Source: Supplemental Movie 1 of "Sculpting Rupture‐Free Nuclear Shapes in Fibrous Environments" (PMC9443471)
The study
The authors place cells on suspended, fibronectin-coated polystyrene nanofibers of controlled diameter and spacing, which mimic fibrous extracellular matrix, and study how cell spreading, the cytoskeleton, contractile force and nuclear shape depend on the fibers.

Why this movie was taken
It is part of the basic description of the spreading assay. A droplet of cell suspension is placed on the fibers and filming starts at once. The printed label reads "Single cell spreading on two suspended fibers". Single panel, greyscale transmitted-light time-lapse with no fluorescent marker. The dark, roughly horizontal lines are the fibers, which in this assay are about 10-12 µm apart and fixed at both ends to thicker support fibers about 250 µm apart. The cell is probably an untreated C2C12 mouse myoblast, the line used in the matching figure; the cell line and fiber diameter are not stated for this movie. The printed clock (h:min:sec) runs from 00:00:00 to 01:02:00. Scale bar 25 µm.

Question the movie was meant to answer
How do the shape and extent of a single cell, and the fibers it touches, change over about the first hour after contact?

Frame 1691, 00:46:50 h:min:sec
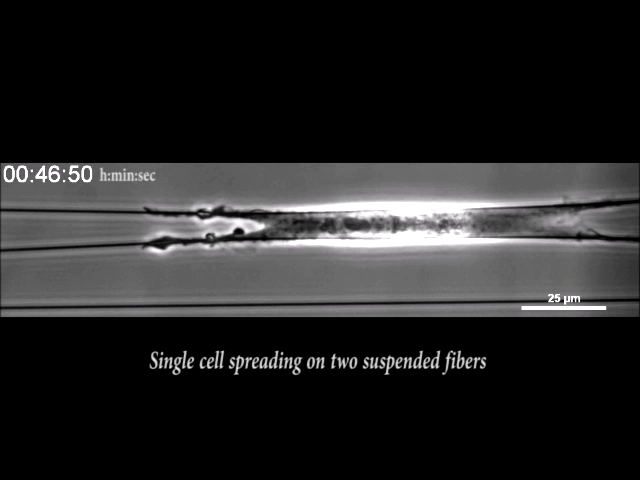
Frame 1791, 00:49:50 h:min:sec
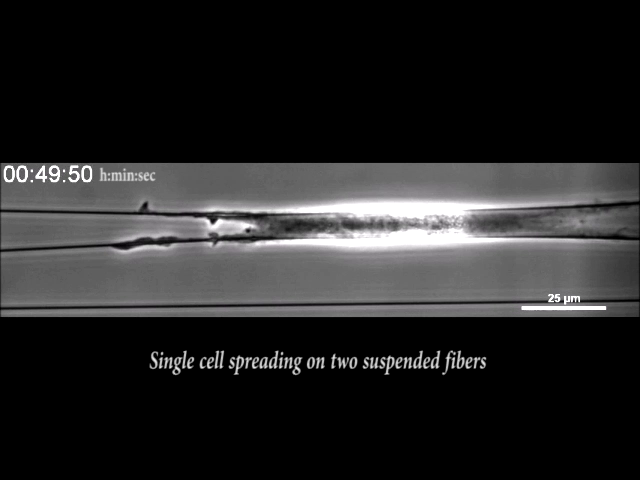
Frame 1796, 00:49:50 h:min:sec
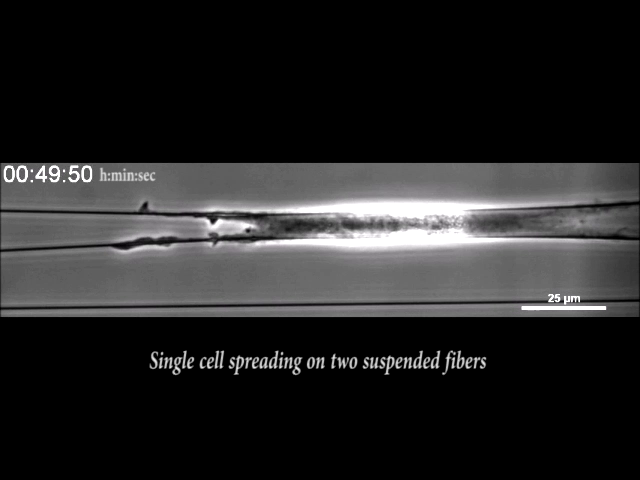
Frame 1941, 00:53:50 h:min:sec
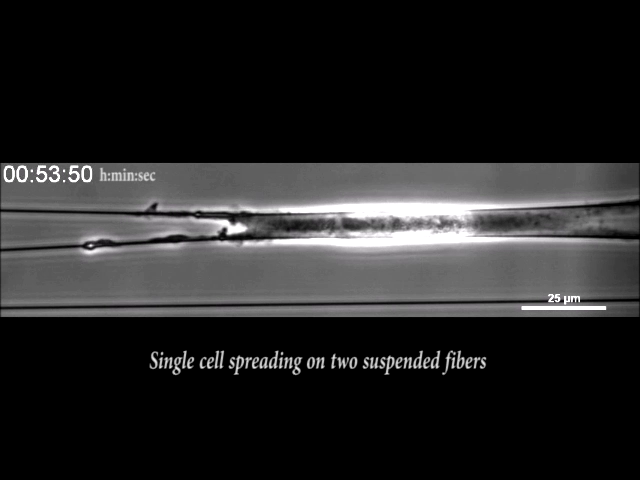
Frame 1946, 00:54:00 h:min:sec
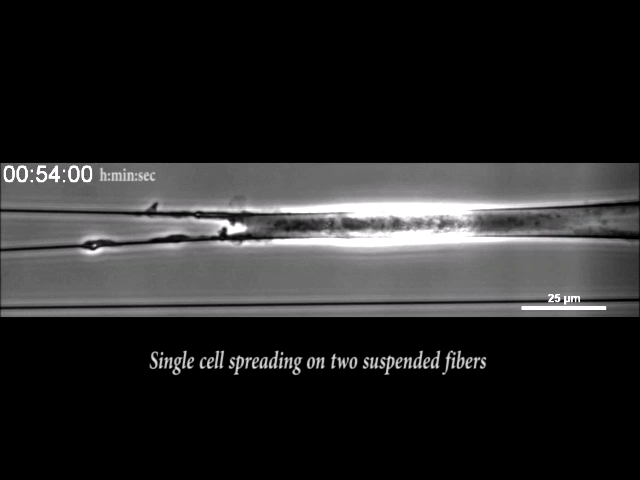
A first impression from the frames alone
A near-synchronous switch at about 46 min at both cell ends and in fiber pull. Seen: after slow filling, the bright arc at the smoother end gives way to a fast-spreading grey veil at about 00:45:40-00:46:50. In the same roughly 70 s the upper arm at the opposite end makes most of a 12 µm advance, and at about 00:46:00 fiber spacing begins to fall again after about 15 min of near-constant value. The notes record these separately. Established: membrane tension and contractility can couple distant parts of a cell. Inference: one cell-wide event, such as a tension drop, release of stored membrane or a change in Rho/Rac balance, could drive all three. This is a single coincidence in one cell, and loss of the halo could make the veil's advance look more abrupt than it is.

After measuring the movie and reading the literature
Whole-cell switch may be a time skip
In one spreading cell, changes at both ends and in fiber pull look simultaneous, but much of the suddenness sits in one 10 s movie step in which everything jumps at once, probably because time is missing, and several of the changes had already begun up to minutes earlier.

A direct test of missing time cannot be run: there is no acquisition record, and the other movies opened (2-4) are sampled every 1-3 min. Two measurements also speak against a simple skip. The fibers left of the cell close by 0.07-0.14 um in the single step from 46:00 to 46:10, more than a one-minute skip at the neighbouring slopes would give. A droplet on the lower arm moves by only 15-30 s worth.

In this 1 cell, a veil at the right end, an advancing upper arm at the left end and renewed fiber pull are all visible near 46 min. The veil and the upper arm do start within about a minute of each other. The rest is staggered. The bright arc fades from about 37 min. The lower left arm advances from about 43:30. The waist narrows from 43.7-44.7 min, and sustained closing of the fibers on the left begins only at 48 min. The described plateau in spacing holds only at the waist and right end.

Much of the abruptness lies in one step. Only 2 of 172 steps, 46:10 and 49:50, disturb all four tested regions of the cell. At 46:10 the change matches 44-80 s of ordinary change by region, and granules inside the cell remain changed after non-rigid registration. A fiber that the cell does not touch also shifts unusually. The printed clock advances one count per image, so a pause would not show. Injected skips were never flagged in all regions at 20-40 s, and only 8 of 73 times at 60 s and 19 of 67 at 90 s; the flag is specific but insensitive. I therefore put missing time at 0.6. A stage or focus disturbance and a real cell-wide tug remain possible.

What is seen is the anomalous step and the staggered onsets. The cause is inferred, and no tension, Rho or Rac mechanism is tested here. By eye, 6 cells in Movies 3 and 4 show no paired switch at their coarse sampling.

The source paper plots mean area and mean force rising over the hour, and its fixed-cell panels show the same stages; it does not describe this timing. The nearest paper opened, PMC13279283, shows long-range Rac-Rho coupling with sensors in other cells. What would be left as new is one coincidence in one cell, at 0.08.

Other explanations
1. One real cell-wide event at about 46 min (tension drop, membrane release, Rho/Rac). For: veil and upper arm lie within about 1 min, and left spacing makes a sharp step unexplained by a one-minute skip. Against: lower arm and waist start 1.5-2.5 min earlier, sustained left pull 2 min later, a cell-free fiber shifts too, and there is no tension or GTPase readout. About 0.12.
2. Stage or focus disturbance without missing time. For: third-fiber shift and background rise from 100.7 to 103.2. Against: 54:00 has a larger background change with normal texture, and the arm tip moves 4.7 um. About 0.12.
3. Local bridging: the veil pulls the fibers together at the right end. For: right-edge spacing (x=630) falls about 0.8 um from 46:00 to 49:40. Against: the waist narrows before the veil is seen, and arm coating disturbs that reading. Plausible partial contributor; it does not compete with missing time.
4. Halo loss makes the veil look abrupt. For: arc fades over about 9 min, inner-arc texture by 45:40. Against: does not explain the left arm. Partial contributor.

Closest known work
Nearest opened: PMC13279283 (De Belly et al., passages read): local Rac activation raises membrane tension and activates Rho at the opposite end, and Rho activates Rac distally. Same: coupling of protrusion and contraction across a cell. Differs: optogenetics and sensors in HL-60 and T cells, not a spreading cell on fibers. Left as new: only an untested timing coincidence in one cell.
PMC9443471 (source, opened): mean area and force in this assay; no switch.
PMC10497540 (passages read): protrusions coiling on fibers; no end-to-end timing in the passages read.
PMC4900667 and PMC6863396 (search openings only): membrane tension limiting actin assembly, and rear retraction under low tension.
A membrane-release switch in spreading fibroblasts is recalled; searches did not return it, so it is a lead only.

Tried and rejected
First third-fiber trackers locked on the picture border and were replaced by a check. First upper-arm tip finder failed at 45:10-46:00; a check replaces it. The lower-arm finder returned nothing at 43:00-43:20 and 44:30-44:40. Earlier left-side onsets of 44.8 and 45.5 min are withdrawn: with a free step at 46:10 they become 48.0 min. Waist widths at x=430 and 450 were too noisy. Granule displacement at the step (residual 0.26 px, against 0.17 for ordinary steps and 0.33 for 60 s) fits a skip of less than a minute but does not rule out a jerk. The first non-rigid script failed on a library option.

